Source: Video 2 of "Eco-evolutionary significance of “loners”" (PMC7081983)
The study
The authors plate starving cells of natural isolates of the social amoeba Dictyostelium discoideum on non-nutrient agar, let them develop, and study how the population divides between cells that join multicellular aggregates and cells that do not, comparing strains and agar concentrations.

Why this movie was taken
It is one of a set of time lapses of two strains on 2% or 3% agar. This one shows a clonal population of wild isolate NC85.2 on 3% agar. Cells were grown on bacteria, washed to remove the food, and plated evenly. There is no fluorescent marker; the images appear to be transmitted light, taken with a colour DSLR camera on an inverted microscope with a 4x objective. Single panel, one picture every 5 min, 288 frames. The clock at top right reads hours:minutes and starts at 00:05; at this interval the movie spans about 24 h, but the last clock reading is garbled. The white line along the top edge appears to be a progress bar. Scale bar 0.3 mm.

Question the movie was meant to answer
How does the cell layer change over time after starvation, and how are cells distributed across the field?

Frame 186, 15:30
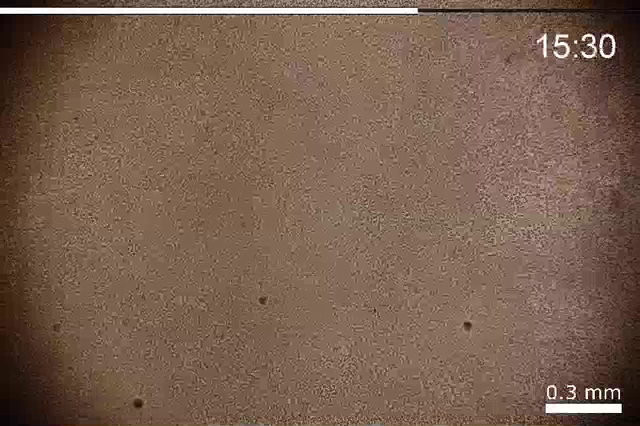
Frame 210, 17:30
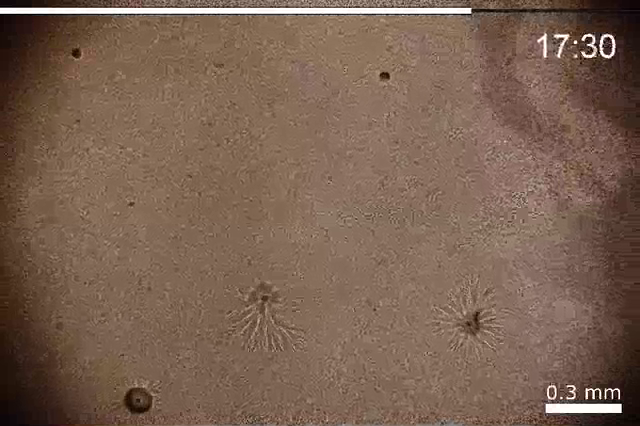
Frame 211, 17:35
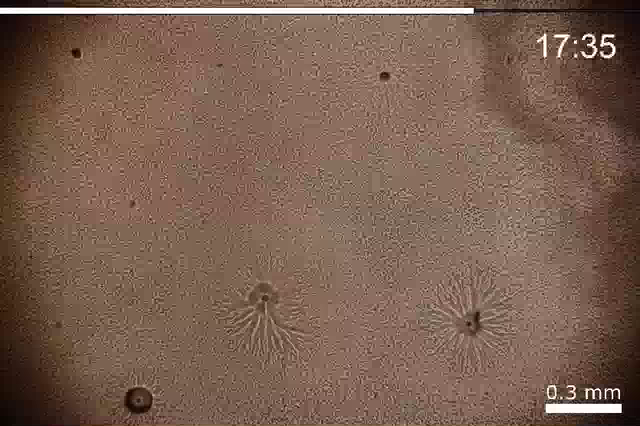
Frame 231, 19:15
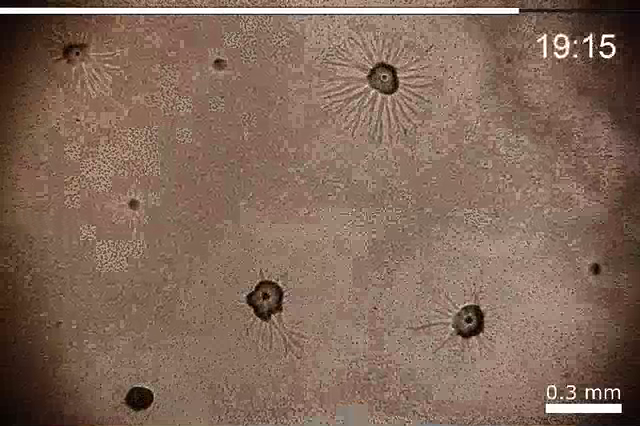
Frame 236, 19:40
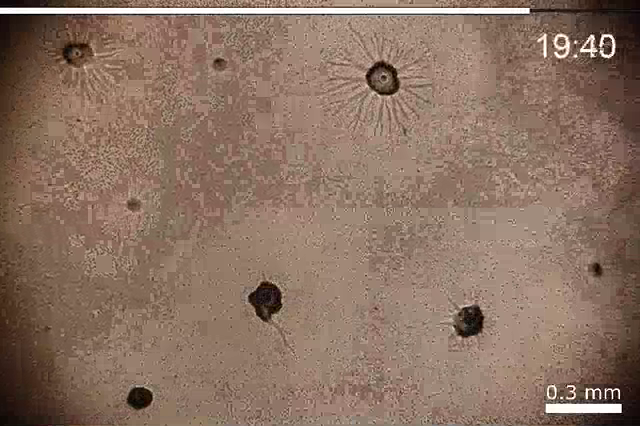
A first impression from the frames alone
A compact knot sits for about one to two hours before its streams or mound growth begin. Seen: each centre first appears as a dark spot of a few tens of micrometres and stays almost unchanged before visible recruitment. Approximate lags from the frames and notes are 14:50 to 16:10 (lower-left), 15:00 to 16:30 (right), 15:30 to 16:30 (lower-middle), 16:50 to 18:10 (upper-middle), 16:50 to 18:40 (upper-left) and longer for the left-hand body. Known: in textbook aggregation a signalling centre organises streams, and the aggregate then grows as cells arrive. Inference: here a small adherent knot seems to come first and may have to mature or reach a threshold before it can recruit over a distance. One caution is that the notes find slow drift toward the lower-middle body during its lag, so weak recruitment may begin earlier.

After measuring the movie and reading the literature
Dark knots come before slime-mould mounds swell
In all eight centres measured in this film a small dark knot appeared two to three hours before the mound swelled, but at the one centre with a sharp close-up the surrounding cell carpet was already thickening before the knot could be seen, so at that centre the knot was probably not the start of gathering.

Starving amoebae gather toward scattered centres, form streams and heap into mounds. The first reader proposed that each centre begins as a dark knot that sits unchanged for one to two hours and must mature before recruiting. The decisive tests, inward cell flow at most centres and knot removal, cannot be run on these pictures.

The order of visible events is real. In 8 of 8 measured centres a knot precedes the mound, by 115-200 minutes (mean 159, SD 33). Knot onset varies more (SD 85 minutes), so the lag is fairly steady, as the first reader's idea would also predict. In the three other wide-field movies 8 of 10 measured centres show the same order with lags of 60-135 minutes; two S4 centres form as pale discs without a dark knot.

Two parts of the description need correction. Most knots grow during the lag (1.4 to 2.5-fold per hour), although three are rather flat and two shrink late in area. Streams also look later than they are: around the upper-middle centre they are absent in frame 210 and present in frame 211, a compression refresh frame.

One centre can be examined closely. Template matching puts close-up S6 in the lower-middle territory. There the cell carpet closes up from frames 152-172, out to about 300 um, while the knot is first detected at frame 177. Close-up S5 shows no comparable change then. Streams show in S6 by frames 188-193, before they are visible in the wide view.

This is 1 of 8 centres. A coarser measure in the other movies found early thickening before the knot at 3 of 8 knot-first centres and not at 5, so no general rule is shown. In S6 itself the outer zone does not clearly empty until about frame 176, so the first thickening may be flattening rather than arrival.

The best reading is ordinary aggregation in which density rises before streams, the sequence described in PMC6478855; I put it at 80% for this centre and 60% for the movie's centres in general. A knot that must mature first stays possible, at about 25%. The claim that knots must mature is not supported; it is contradicted at one centre and untested at seven.

The source paper does not report knot timing in the text passages, S1 Fig, Figs 1-2 or S1 Text examined; S2-S4 Figs were not opened. What is left as new is a steady 2.7-hour interval in one movie.

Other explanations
1. The knot forms first and must mature or reach a threshold before recruiting: about 25% as a rule for S2. For: steady lag, r = 0.93, n = 8, and no early annulus drop at 5 of 8 centres elsewhere. Against: thickening to about 300 um before the knot at LM (1 of 1 close-up), growth during the lag, 2 disc-first S4 centres.
2. The lag is a compression artefact: about 5%. Compression delays visible streams, but the knot-to-mound lag holds in dark-area measurements in 4 of 4 wide-field movies.
3. Leftover plating clumps act as seeds: about 10%. Checked only at LM: a faint spot in frames 100-160 lies about 16 px (64 um) from the later knot and fades before it. Not checked at the other 7.
4. S6 contrast loss is defocus: unlikely, because it is graded with distance and S5 does not change in the same frames. S5 is an imperfect control: by its coordinates it lies roughly 260-280 um from two later centres (U2, LH), so it also shows that thickening did not reach that far ahead of those knots.

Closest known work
PMC6478855 (opened, keyword passages) is nearest: cells move periodically toward the centre, density rises over the first few waves, and streams then a mound follow. Same: crowding before streams. Differs: no knot-to-mound timing, no natural isolates. PMC6408547 (opened, keyword passages): simulated centres arise in denser areas; cites experiments with about 13 synchronised cells per centre. Same: local density first. Differs: a model, no dark knot. PMC6592521 (abstract only): streaming about 7 h, mounds about 10 h in wild type. PMC7081983 (source): no report in the passages read. Left as new: only the measured knot-to-mound interval in NC85.2 on 3% agar (n = 8, one movie).

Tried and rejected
Stream onset by eye in S2: rejected, compression hides streams. Cell-velocity tracking: not attempted, because at established cell speeds displacement in 5 min exceeds cell spacing; the decisive inward-flow test is therefore missing. Annulus contrast in S1, S3 and S4: a drop to <85% at S1 100 (knot 108), S4 upper-left 71 (85), S4 lower-left 68 (82), S3a 69 (67), S3b 89 (78), S4 right edge 148 (100), none at S4 upper-middle and bottom; inconsistent, compressed and sensitive to baseline, so it neither supports nor extends the LM result. For the S4 discs the area threshold fires after the discs are visible by eye. Leftover-clump origin: rejected for LM only. S6 also shows streams rounding into a disc at frames 203-207 and reforming by 212; not pursued.

